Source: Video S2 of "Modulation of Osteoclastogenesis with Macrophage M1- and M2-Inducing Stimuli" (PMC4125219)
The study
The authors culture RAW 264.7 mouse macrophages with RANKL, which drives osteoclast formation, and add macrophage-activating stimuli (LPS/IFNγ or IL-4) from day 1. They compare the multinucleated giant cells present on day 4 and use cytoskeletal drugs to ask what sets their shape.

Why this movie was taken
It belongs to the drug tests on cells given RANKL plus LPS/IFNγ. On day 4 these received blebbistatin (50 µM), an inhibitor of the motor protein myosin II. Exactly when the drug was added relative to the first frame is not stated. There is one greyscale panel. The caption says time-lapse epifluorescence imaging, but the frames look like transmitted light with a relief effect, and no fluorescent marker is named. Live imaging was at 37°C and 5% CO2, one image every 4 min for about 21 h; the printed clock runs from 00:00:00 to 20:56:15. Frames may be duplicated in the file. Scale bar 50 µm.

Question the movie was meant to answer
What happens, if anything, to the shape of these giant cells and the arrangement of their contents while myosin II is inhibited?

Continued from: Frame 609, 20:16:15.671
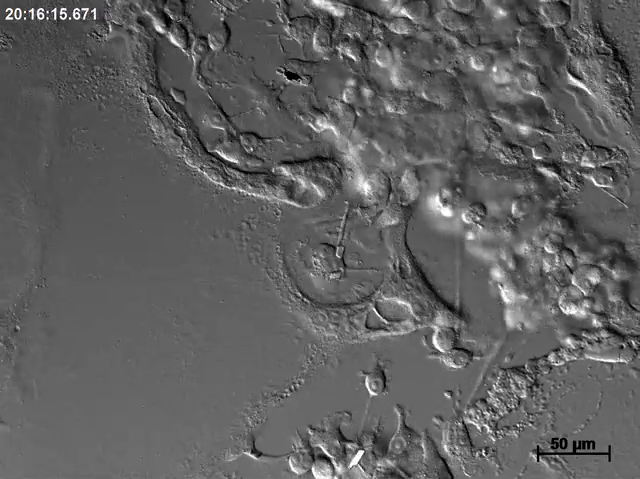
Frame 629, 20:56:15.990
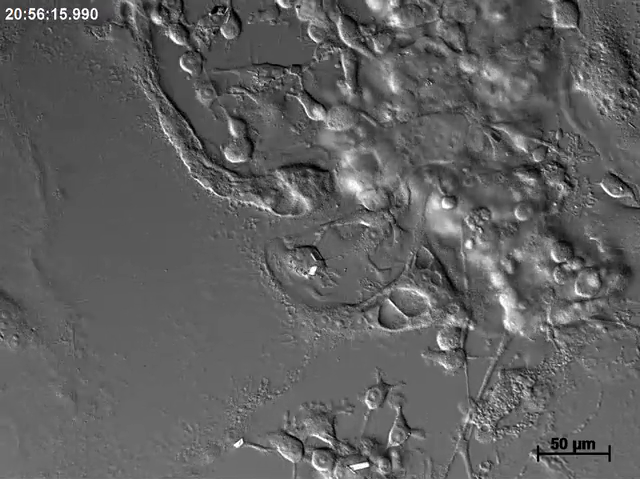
The giant cell ends the movie still broadly spread, with its contents packed into a compact rim. Its lower body keeps remodelling: the two large vacuoles expand, and a separate triangular vacuole becomes clear in the arm by about 20:32, consistent with continued fluid uptake or merging. The taut arc loses its even curve as the arm broadens, while strands near it sharpen and cross below, so tension appears to be redistributed among attachments rather than abolished.

The rounded sheet at the neck spreads roughly 10 µm farther on each side. Its long rods give way to a compact central cluster, suggesting crystal movement or reorientation. A small macrophage regrows branched processes, so its rounding was reversible. The adjacent sheet's ridge swells into clear blisters, the largest about 30 µm long, which collapse between 20:44 and 20:52 and leave flattened granular residue, so it too probably ruptures.

Overall, the giant cell clears its interior outward and does not collapse under blebbistatin. The same study's untreated giant cell also gathers its nuclei into a rim around a clear centre, so this arrangement cannot be credited to myosin II inhibition; the drug, if active, simply fails to prevent it.

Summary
RAW 264.7 macrophages fused under RANKL into giant cells, which LPS/IFNγ then pushed toward inflammatory activation. In adherent cells generally, actin and adhesions hold the edge out, myosin II supplies tension, and microtubule motors move organelles. At 0:00 the largest cell lay thin and spread, with separate nuclear islands and a vacuole cluster inside. By 1:08 its upper nuclei had joined the margin. The vacuoles followed as one unit, creeping at first, reaching about 100 µm/h near 3:50 and docking by 4:16. The lower nuclei moved the opposite way, still grouped, and left view by 9:24, so their fate is unknown; a lone body reached the rim by 13:12. The loaded margin bowed inward from about 6:04, with neighbours spreading beside it, and repeatedly flattened and compacted. Granular arcs crossed its far side after 15:00, and one broke up beside the rim near 19:04. Nearby macrophages kept extending, retracting and migrating, some while tethered. The adjacent sheet also cleared its interior, but its nuclear body became cobbled from about 11:36 and parts swelled and collapsed at 14:20–14:32 and 20:44–20:52, probably dying. At 20:56 the giant cell remained spread, with a narrow, compact upper rim and enlarged vacuoles in its lower body.

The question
Partly answered. In blebbistatin, the giant cell kept its broad, thin spread but not its internal arrangement: separate interior groups moved into a thick margin. The frames at 0:00 and 4:24 show this best; 11:32 and 20:56 show the rim packed, then narrowed. The margin also bowed inward and was remodelled late. However, the same study's untreated giant cell (Video S3) does much the same: its scattered nuclei gather into a granular rim around a clear disk, and its outline changes too. In cytochalasin D (Video S1) the reverse happens: the clear centre fills and nuclei move inward. So the clear centre and thick rim need intact actin, but not, on this evidence, full myosin II activity. This rests on one or two cells per condition. Dosing time and drug activity over 21 h are unknown, the untreated movie has no printed clock, and much of this cell lies outside the field.

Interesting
1. Outward clearing that survives myosin II inhibition. Upper nuclei arrived by 1:08, vacuoles by 4:16 and a lone body by 13:12; the vacuoles and the lone body sped up as they neared the rim. Flow of cytoplasm into an actin-rich rim, or microtubule motors, could drive this. The sequence is clear, the mechanism a guess. Test: label nuclei, microtubules and actin, then add nocodazole or low cytochalasin, with vehicle and inactive-enantiomer controls.

2. Sudden vacuole loss. Large vacuoles swelled over tens of minutes, then vanished within 4–8 min (between 4:32 and 4:40, 6:16 and 6:24, 7:36 and 7:40). Large vacuoles also come and go in the untreated cell's rim, so inflammatory activation or normal giant-cell physiology may suffice. I am confident of the turnover, unsure of its route. Test: fluorescent dextran with a membrane marker, with and without macropinocytosis inhibitors.

3. Macrophages apparently handling crystals. Needles, rods and plates moved with cells and sometimes seemed inside them (particles near 6:48, bright rods at 16:52 and 20:56); no similar rods stood out in the frames of the other two movies that were compared. At 50 µM, blebbistatin precipitates over hours, lowering the effective dose (PMC4886532), and the particles could stimulate the macrophages. Moderately sure they are crystals, less sure of uptake. Test: cell-free drug medium, confocal sections, and a more soluble analogue such as para-aminoblebbistatin.

